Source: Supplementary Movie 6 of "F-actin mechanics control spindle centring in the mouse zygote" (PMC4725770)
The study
The authors fertilise mouse oocytes in vitro and film the one-cell embryo live, to ask how the female and male pronuclei, and later the chromosomes and spindle, are positioned for the first division. They test the roles of F-actin, myosins, microtubules and cortical tension.

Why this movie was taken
It tests Myosin-Vb, a motor that moves along F-actin. The embryo expresses Myosin-Vb tail, which acts as a dominant negative, and histone-RFP (purple), which marks the DNA. The purple signal is a projection over 20 µm, overlaid on transmitted light (grey). There is one panel, a single embryo, chosen because its two pronuclei start near the cortex and close to each other; a companion movie shows an embryo where they start far apart. The caption puts the first picture 4 h after fertilisation, then one picture every 1 h; there are five frames and no printed clock, so the later times are not certain. Spinning disk microscopy, 37 °C. Scale bar 10 µm.

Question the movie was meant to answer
When Myosin-Vb is disrupted, what happens over time to the position of the two sets of DNA, relative to the embryo and to each other, and to the embryo itself?

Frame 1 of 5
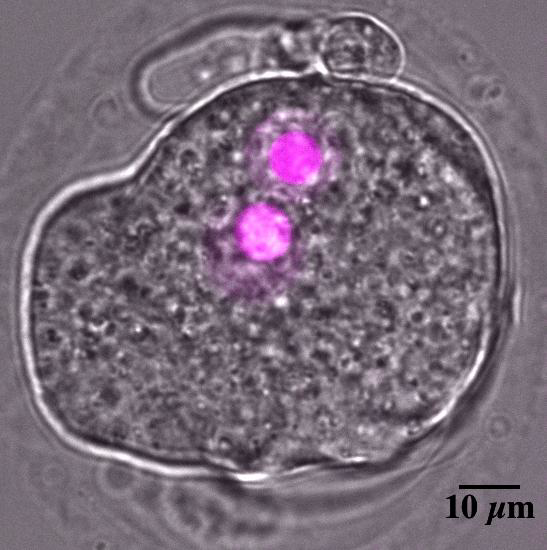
This is a one-cell mouse embryo carrying its parents' genomes in two separate pronuclei, which must come together near the cell centre so that the first division is roughly equal. The female pronucleus normally forms beside the second polar body and the male near the sperm entry site, and both then move inward, helped by microtubules and F-actin. In mouse oocytes, Myosin-Vb on vesicles keeps a cytoplasmic actin mesh moving (PMC5187413). The dominant-negative tail should block Myosin-Vb, testing whether centring and a regular cell shape depend on it.

Both genomes are still in interphase, with no condensed chromosomes. Each pronucleus is a pale histone-RFP disc about 14-15 µm wide, and the compact bright ball inside it, about 8-9 µm wide, is probably its large nucleolus precursor body with surrounding chromatin. The two pronuclei lie almost edge to edge, their centres about 16 µm apart, unmerged. The upper one is centred about 14 µm beneath the polar bodies, so it is probably female; the other projects within about 6 µm of the middle of the cell, though it may lie near the upper or lower surface.

The cell, roughly 77 by 66 µm, is not round: one side bulges beyond a shallow notch and the surface opposite the polar bodies is uneven. The companion tail zygote is also misshapen at this stage, whereas control zygotes with pronuclei are smoothly rounded. That suggests unequal cortical tension linked to the tail, but only single embryos are being compared.

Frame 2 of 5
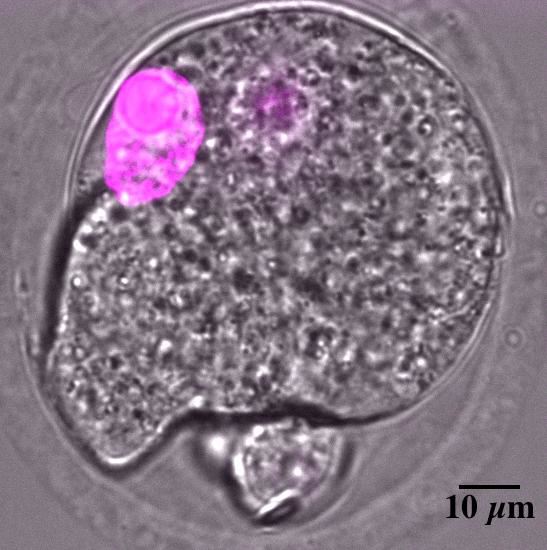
Instead of moving to the centre, one pronucleus now lies against the cortex. It holds almost all the bright histone-RFP in an oval about 16 by 23 µm, with its edge within a couple of micrometres of the surface and far from the polar body. It is smooth-edged and has no condensed chromosomes, so the embryo is still in interphase. It is much wider than either 14-15 µm pronucleus before, which fits swelling by chromatin decondensation and protein import. Such growth normally takes most of pronuclear life, so more than the stated hour may have passed.

The round body inside it, about 10 µm wide and also visible in transmitted light, is most likely its nucleolus precursor body, with granular chromatin around it. The other pronucleus is probably the faint, diffuse patch about 21 µm away and about 14 µm from the nearest visible surface, mostly outside the projected depth. The genomes therefore appear to be apart, not fused, and parental identity is lost.

The cell has also rolled and reshaped, with a pointed lobe and a concave face beside the polar body. Rolling prevents tracing a path, but the eccentric position fits failed centring, probably with abnormal cortical tension.

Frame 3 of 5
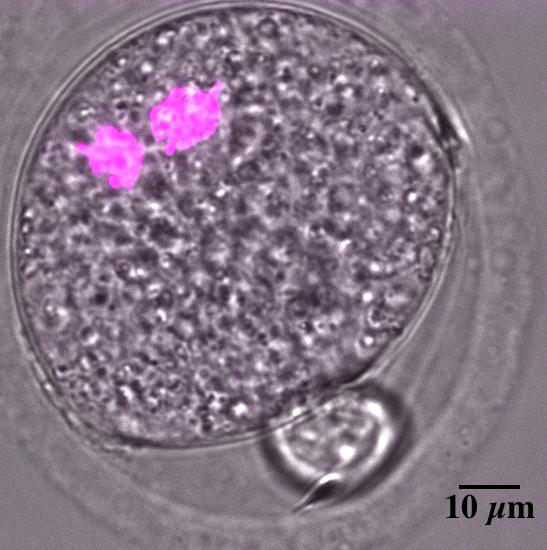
The zygote has entered its first mitosis with the parental genomes still separate and off-centre. The smooth pronucleus and its faint neighbour have been replaced by two compact, knobbly histone-RFP clumps, each about 9-11 µm wide with protruding chromosome arms. No pronuclear outline remains, and a weak histone-RFP haze now fills the whole cytoplasm, where there was none before. That fits release of unbound histone at envelope breakdown, so this is prometaphase rather than prophase. The clumps are not facing plates, so anaphase is unlikely. They are almost certainly maternal and paternal chromosomes, although which is which is unknown.

Their centres lie about 13 µm apart. Each set is about 20 µm from the cell centre and nearer the cortex opposite the polar body. The DNA that pressed against the cortex has moved a few micrometres deeper, but rounding could account for this. In control zygotes at this stage the two sets also lie side by side, but around the cell centre. Spindle microtubules probably now gather the chromosomes, but are unlabelled.

The lobe and concavity have gone: the cell is nearly round, probably through mitotic cortical stiffening, so the earlier deformation was reversible. Mouse zygotes normally reach mitosis many hours later than 6 h, so the nominal time is doubtful; the unrecorded hours most likely fall before the pronuclei were seen enlarged.

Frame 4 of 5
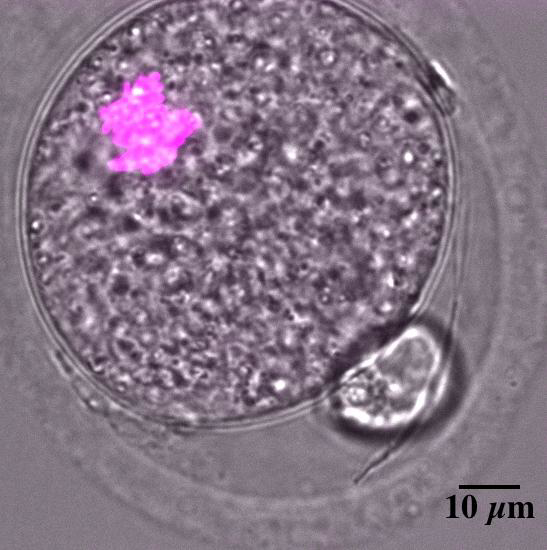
The two parental chromosome sets have come together, but where they already were, far from the cell centre. The two histone-RFP clumps, about 13 µm apart before, now form one ragged mass about 17 µm across. Its middle is still about 20 µm from the cell centre, on the side opposite the polar body. Gathering the genomes and centring them are therefore separable here. Spindle microtubules probably capture and draw the sets together, whereas moving the whole assembly inward probably needs the actin network that the Myosin-Vb tail should disturb.

Chromosome arms project in several directions and no flat plate is visible, so prometaphase is likeliest, although a metaphase plate seen face-on or tilted could look similar. The projection could also overlap sets at different depths, so their mixing is not shown.

The zygote is now almost a sphere, about 70 µm across, consistent with continued mitotic cortical tension. Rounding has not brought the chromosomes to the centre, so an off-centre spindle and unequal cleavage become a risk.

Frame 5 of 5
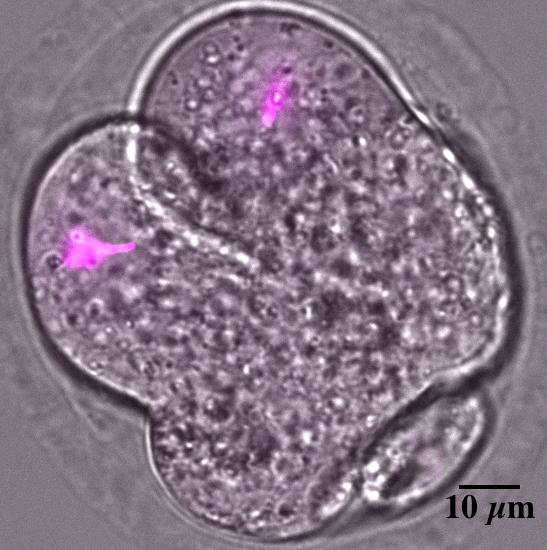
The zygote has separated its chromosomes and begun to cleave, but off-centre and from one side. The single histone-RFP mass is now two smaller, compact sets about 40 µm apart, each in its own lobe, with a membrane fold between them. This fits late anaphase or telophase rather than the parental sets drifting apart again, though anaphase itself fell between frames. Only two groups are seen, as if the gathered genomes were segregated along one axis, although chromosomes outside the 20 µm projection would be missed.

The furrow has cut roughly 30 µm inward from the cortex nearest the former chromosome mass, while the rest of the cytoplasm still appears continuous. A control zygote filmed just after anaphase instead narrows from both sides between its sets. Probably the eccentric spindle signals sooner to the nearest cortex, so actomyosin contracts there first.

One set trails a thin chromatin arm about 5 µm long toward the cell interior. It could be a lagging chromosome or the end of a stretched bridge, but a control daughter set trails a similar arm after division, so it need not be a tail effect. The spherical shape has given way to unequal lobes, including one beside the polar body with no DNA visible, suggesting uneven cortical tension. Unequal division or fragmentation is possible, but completion is not shown, and comparison between single embryos cannot prove that Myosin-Vb loss caused this.

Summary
The zygote must bring two parental genomes to its centre before dividing. Microtubules and a Myosin-stirred actin mesh are thought to share that work, and the Myosin-Vb tail should weaken the actin part. The caption's times are doubtful mainly between frames 1 and 2, where a matching control movie has a 12 h gap. Hourly spacing afterwards fits other mouse zygotes, which take about 1.6 h from envelope breakdown to anaphase (PMC5575289).

At 4 h, two interphase pronuclei about 14-15 µm wide, each containing a bright ball, lay almost edge to edge in a bulging cell. In frame 2, one enlarged pronucleus sat against the cortex, the other was probably the faint patch about 21 µm away, and the cell was strongly lobed. In frame 3, histone-RFP had leaked into the cytoplasm, the chromosomes had condensed into two sets about 20 µm off-centre, and the cell was nearly round. In frame 4, the sets had gathered there into one ragged mass, probably through spindle microtubules. In frame 5, after an unseen anaphase, two smaller sets lay about 40 µm apart, with a furrow cutting in between them from the nearby side. The cell was lobed again, and completed division is not shown.

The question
Mostly answered for this embryo. The DNA stayed off-centre through frames 2-4, about 20 µm away in mitosis, whereas control chromosomes sit within about 3 µm of the centre. The two sets still came together between frames 3 and 4, so meeting did not require centring. It probably required starting close: in the companion tail embryo, sets that began far apart stayed apart and formed four groups at anaphase. Frame 5 shows one-sided cleavage and irregular lobes, unlike the control that narrows from both sides.

The starting position is less clear. In frame 1, one pronucleus projects near the middle, although the background says both began near the cortex. Depth is hidden and the cell rolled before frame 2, so the DNA may have stayed peripheral rather than moved outward. The controls and companion make a tail effect likely, but they are single embryos. Other work found that pronuclei still moved inward without Rab11a vesicles, with microtubules and dynein driving the later phase (PMC7864974), so how the tail blocks centring remains open.

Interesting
1. The cell is lobed in interphase, round with condensed chromosomes, and lobed again at cleavage (frames 1-5). The companion tail embryo repeats this sequence, while control zygotes are smoothly rounded in interphase. Cortical tension may follow the cell cycle, with mitotic stiffening masking an interphase defect; the mechanism is a guess. Measure tension by micropipette aspiration in tail and control zygotes, alongside phospho-myosin staining.

2. The parental sets condense apart and gather afterwards (frames 3-4), then yield two visible groups. Mouse zygotes build two spindles that normally align, and misaligned ones send the genomes in different directions (PMC8563290). The close pair here may have aligned, while the distant pair in the companion did not. I am moderately confident about gathering, but not about mixing. Film tubulin and centromeres with parent-specific chromosome labels in three dimensions.

3. One separated set trails a chromatin arm toward the cell interior (frame 5). This could be a lagging chromosome or bridge, but a control set shows a similar arm, so confidence in a tail effect is very low. Film anaphase every few minutes with a kinetochore marker, then score micronuclei in tail and control embryos.

